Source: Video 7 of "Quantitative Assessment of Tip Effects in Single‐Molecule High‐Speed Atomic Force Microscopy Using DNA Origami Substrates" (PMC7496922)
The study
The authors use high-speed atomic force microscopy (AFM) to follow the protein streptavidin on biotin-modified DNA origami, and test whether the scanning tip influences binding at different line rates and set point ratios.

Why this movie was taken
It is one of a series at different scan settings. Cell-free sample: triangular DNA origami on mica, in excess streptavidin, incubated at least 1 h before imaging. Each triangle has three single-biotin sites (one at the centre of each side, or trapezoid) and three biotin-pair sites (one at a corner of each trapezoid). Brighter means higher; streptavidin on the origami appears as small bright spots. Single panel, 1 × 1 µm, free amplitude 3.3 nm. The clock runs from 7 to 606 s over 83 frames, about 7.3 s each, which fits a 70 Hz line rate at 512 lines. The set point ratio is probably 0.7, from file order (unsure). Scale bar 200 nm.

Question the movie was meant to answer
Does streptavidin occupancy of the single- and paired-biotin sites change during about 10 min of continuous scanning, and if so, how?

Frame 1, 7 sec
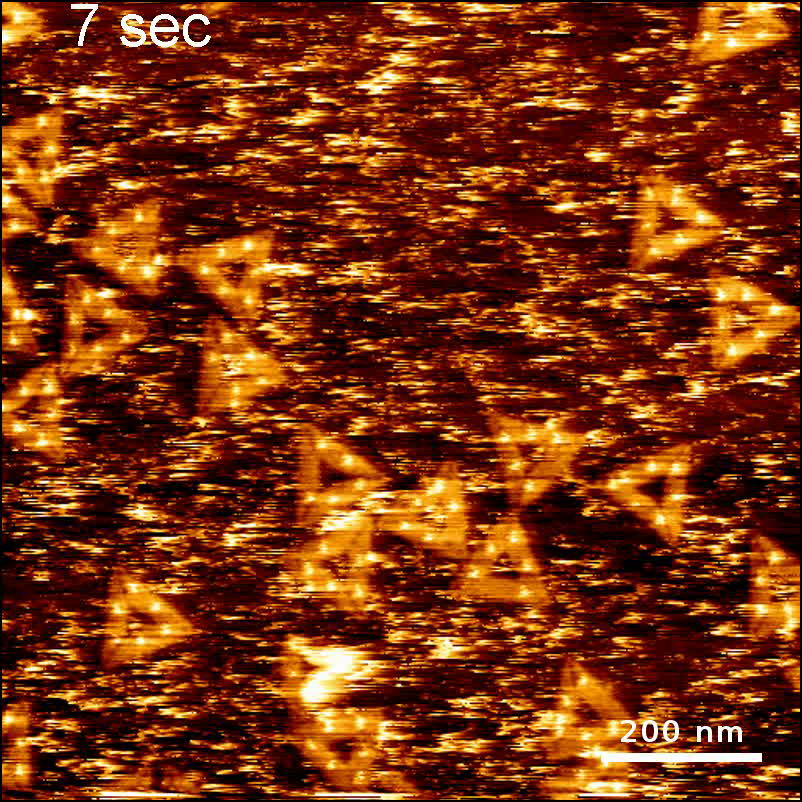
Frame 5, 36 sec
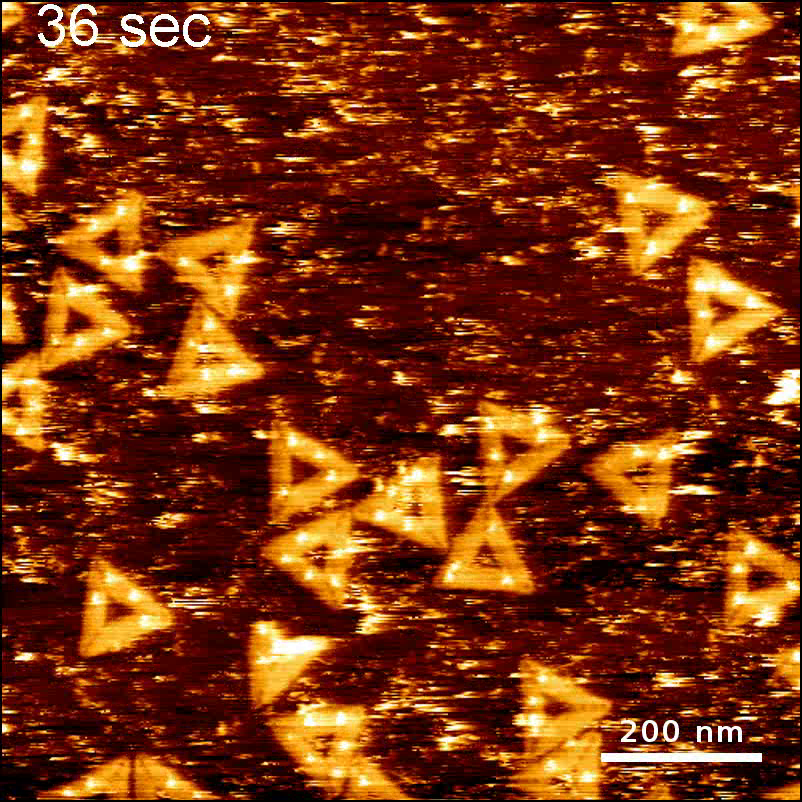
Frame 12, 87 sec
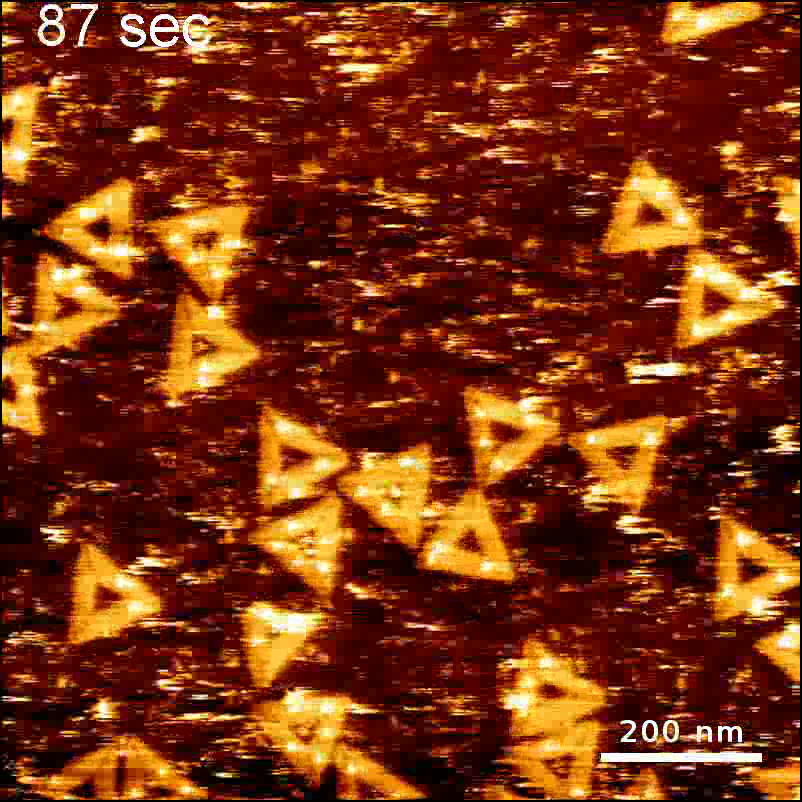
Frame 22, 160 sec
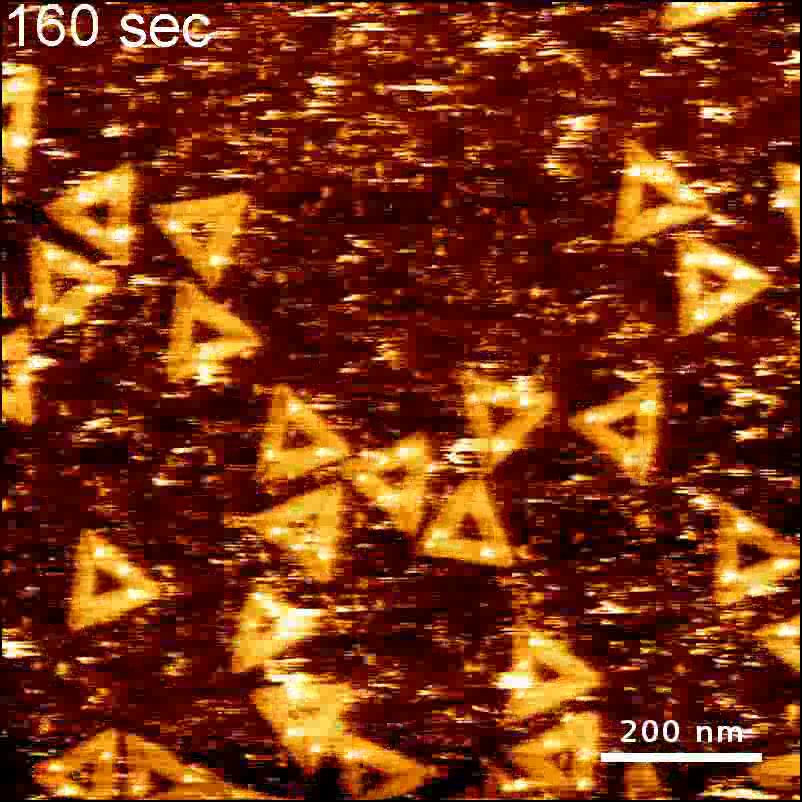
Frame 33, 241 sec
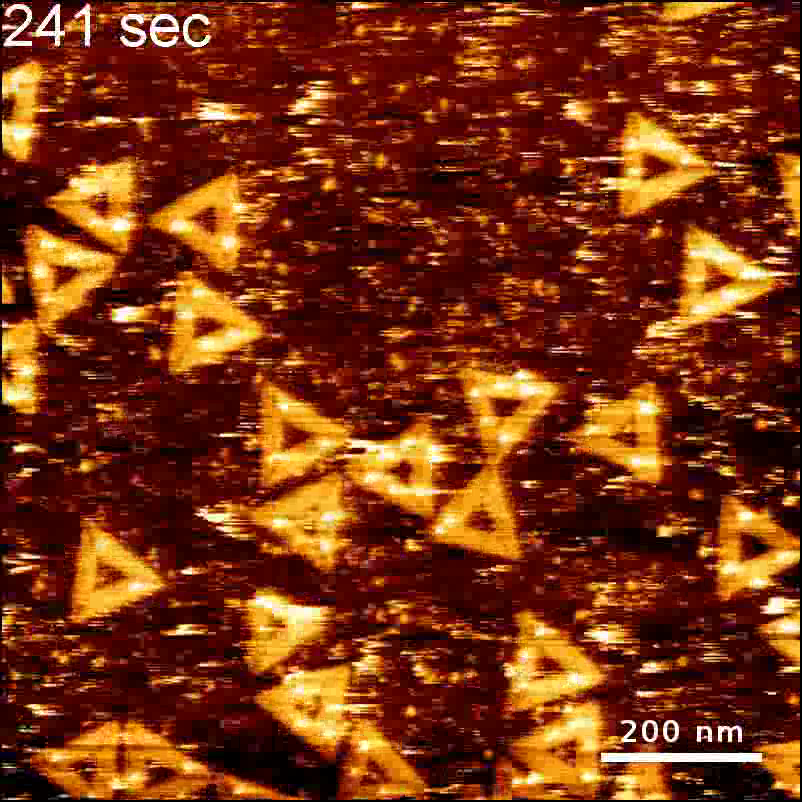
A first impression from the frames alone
Paired sites seem to be two populations: very stable and easily emptied. The notes count 18 of 48 paired sites filled without a clear break and an average loss of one per about 380 s. If all 42 initially filled paired sites shared that rate, about 9 would survive 600 s (exp(-600/380) = 0.21), so twice as many survive as expected. The lower-left corner of the lowest central board is filled whenever it is readable in the sheets, whereas its lower-right corner empties, refills and empties again. Some pairs may hold protein through both biotins, while others lack a working second biotin or have poor geometry. Missed short breaks and loose protein could also create the excess.

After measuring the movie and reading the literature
Most double-anchored proteins stay; a minority flickers
On DNA triangles scanned by a fast probe, 23 of 43 double-anchored proteins were never seen to let go in ten minutes, while sites that had failed once lost protein again about five times faster; single-anchored sites differ by which mirror form of the triangle is seen.

What could not be tested comes first: whether a weak paired site lacks a biotin cannot be read from these images, breaks shorter than a frame are invisible, and one of three movies (s014) shows no significant excess of unbroken sites (35/45 against 31.4 expected, p=0.16).

The observation itself holds. I tracked 16 triangles through the movie and followed 47 paired and 48 single sites. Of 43 initially filled paired sites, 23 were never seen empty; equal sites with the measured loss and refill rates would leave about 12. The first reader's proposed test, one rate against two for the time to first loss, favours two in 3 of 3 fast movies. The fits give a weak share of 31%, 14% and 13%. After a refill, paired sites lost protein faster than before any loss: 1 per 159 s against 1 per 796 s here, with ratios of 5 to 7 in the three movies, though s014 has only five repeat losses. Single sites show no such repeat effect.

So double-anchored sites are not alike. The likeliest cause is that a minority grips through one biotin: their repeat-loss rate is near that of single sites. Damage at the first break may contribute, and a continuous spread of rates is not excluded. The nearest paper I opened sorted bidentate sites into constant-on (61%), fluctuating (35%) and constant-off (4%) and suspected lost biotin strands. This is thus a new case of a known kind.

The source paper plots averages. Fig S2 shows that this movie was taken at set point 0.8; its curve in Fig S4 drops early and then levels, which two classes would give, but no classes are reported.

The check also exposed a second pattern. Boards appear in two mirror forms, eight each here, as expected if they land on either face. Pairs fill equally on both. Single sites do not: late occupancy is 15% against 58% here, 10% against 60% in s006 and 4% against 50% in s014, but 78% against 79% at 10 Hz. Individual boards overlap, s014 has four boards of one form, and those were nearly empty from the start, so loss under the tip was not watched there. The forms differ most in refilling. Which face is up, and whether linkers thread or retract, is unknown. I found no report of this in the source or in the open-access searches. Boards with a face marker would test it.

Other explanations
1. Damage at the first failure turns an ordinary pair weak. FOR: faster repeat loss in 3 of 3 movies. AGAINST: alone it leaves first losses on one exponential, and they are not; first losses fall from first to second half, 16 to 4, 14 to 5, 8 to 2. May add to the best explanation; 0.2 as main cause.
2. Scan settling: equal sites, harsher tip early. FOR: would give the same early cluster of first losses. AGAINST: repeat losses, which come later, are faster, not slower. Not tested directly; 0.1.
3. Landing face. FOR: L pairs lose and refill faster in the main movie (first loss 1/457 vs 1/1585 s). AGAINST: s006 1/1555 vs 1/1618 s; excess survives separate rates per form (23 vs 14.0, p=0.001). 0.1 as main cause.
4. Detection error (streaks, loose protein, neighbours). FOR: some decoys read filled; decoy repeat ratio 1.9, p=0.09. AGAINST: holds without ambiguous sites and at five settings. 0.1.
5. Equal sites with fast rebinding. AGAINST: one-rate simulations include rebinding and fail in main and s006. 0.05.

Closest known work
PMC11475364 (Dominguez 2022; opened), nearest: HS-AFM of bidentate streptavidin sites on rectangular origami, 50 ms frames, about 105 s: 61% constant-on, 35% fluctuating, 4% constant-off; outliers may have lost one biotin staple. Same classes and proposed cause. Left as new here: two-rate test on first losses, faster loss after a refill, over 10 min; and the mirror-form difference of single sites, which the passages read do not discuss.
PMC12257290 (Rabbe 2025; opened in passages): bidentate sites mark orientation and adsorption geometry; no tip-driven loss by face in those passages.
Abstract only: PMC5913233, strand incorporation down to 48% at edges; PMC12643347, mirror-image landing of chiral origami on mica.
From memory, not found in PMC: a 2013 JACS paper on biotin linkers threading through origami; a lead only.

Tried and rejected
First tracker timed out, rewritten (12). One rate for all pairs: rejected in main and s006; in s014 rejected by first-loss times (p=0.01) and repeat loss (p=0.006) but not by unbroken count (p=0.16). One rate per mirror form: same outcome. Mirror form as cause of pair occupancy: no late difference (p=0.49, 0.16, 0.59). Repeat loss in single sites: none (ratios 0.6, 0.9, 1.4; p=0.98, 0.66, 0.10). Hidden one-frame breaks: nearly none. In the main movie mirror form was first assigned by eye, then checked from pairs alone; elsewhere from pairs alone. Vertex decoys are imperfect (blunt corners). s002 used no smoothing, so its comparison is within-movie only. Earlier assumption that this movie is SR 0.7: corrected.

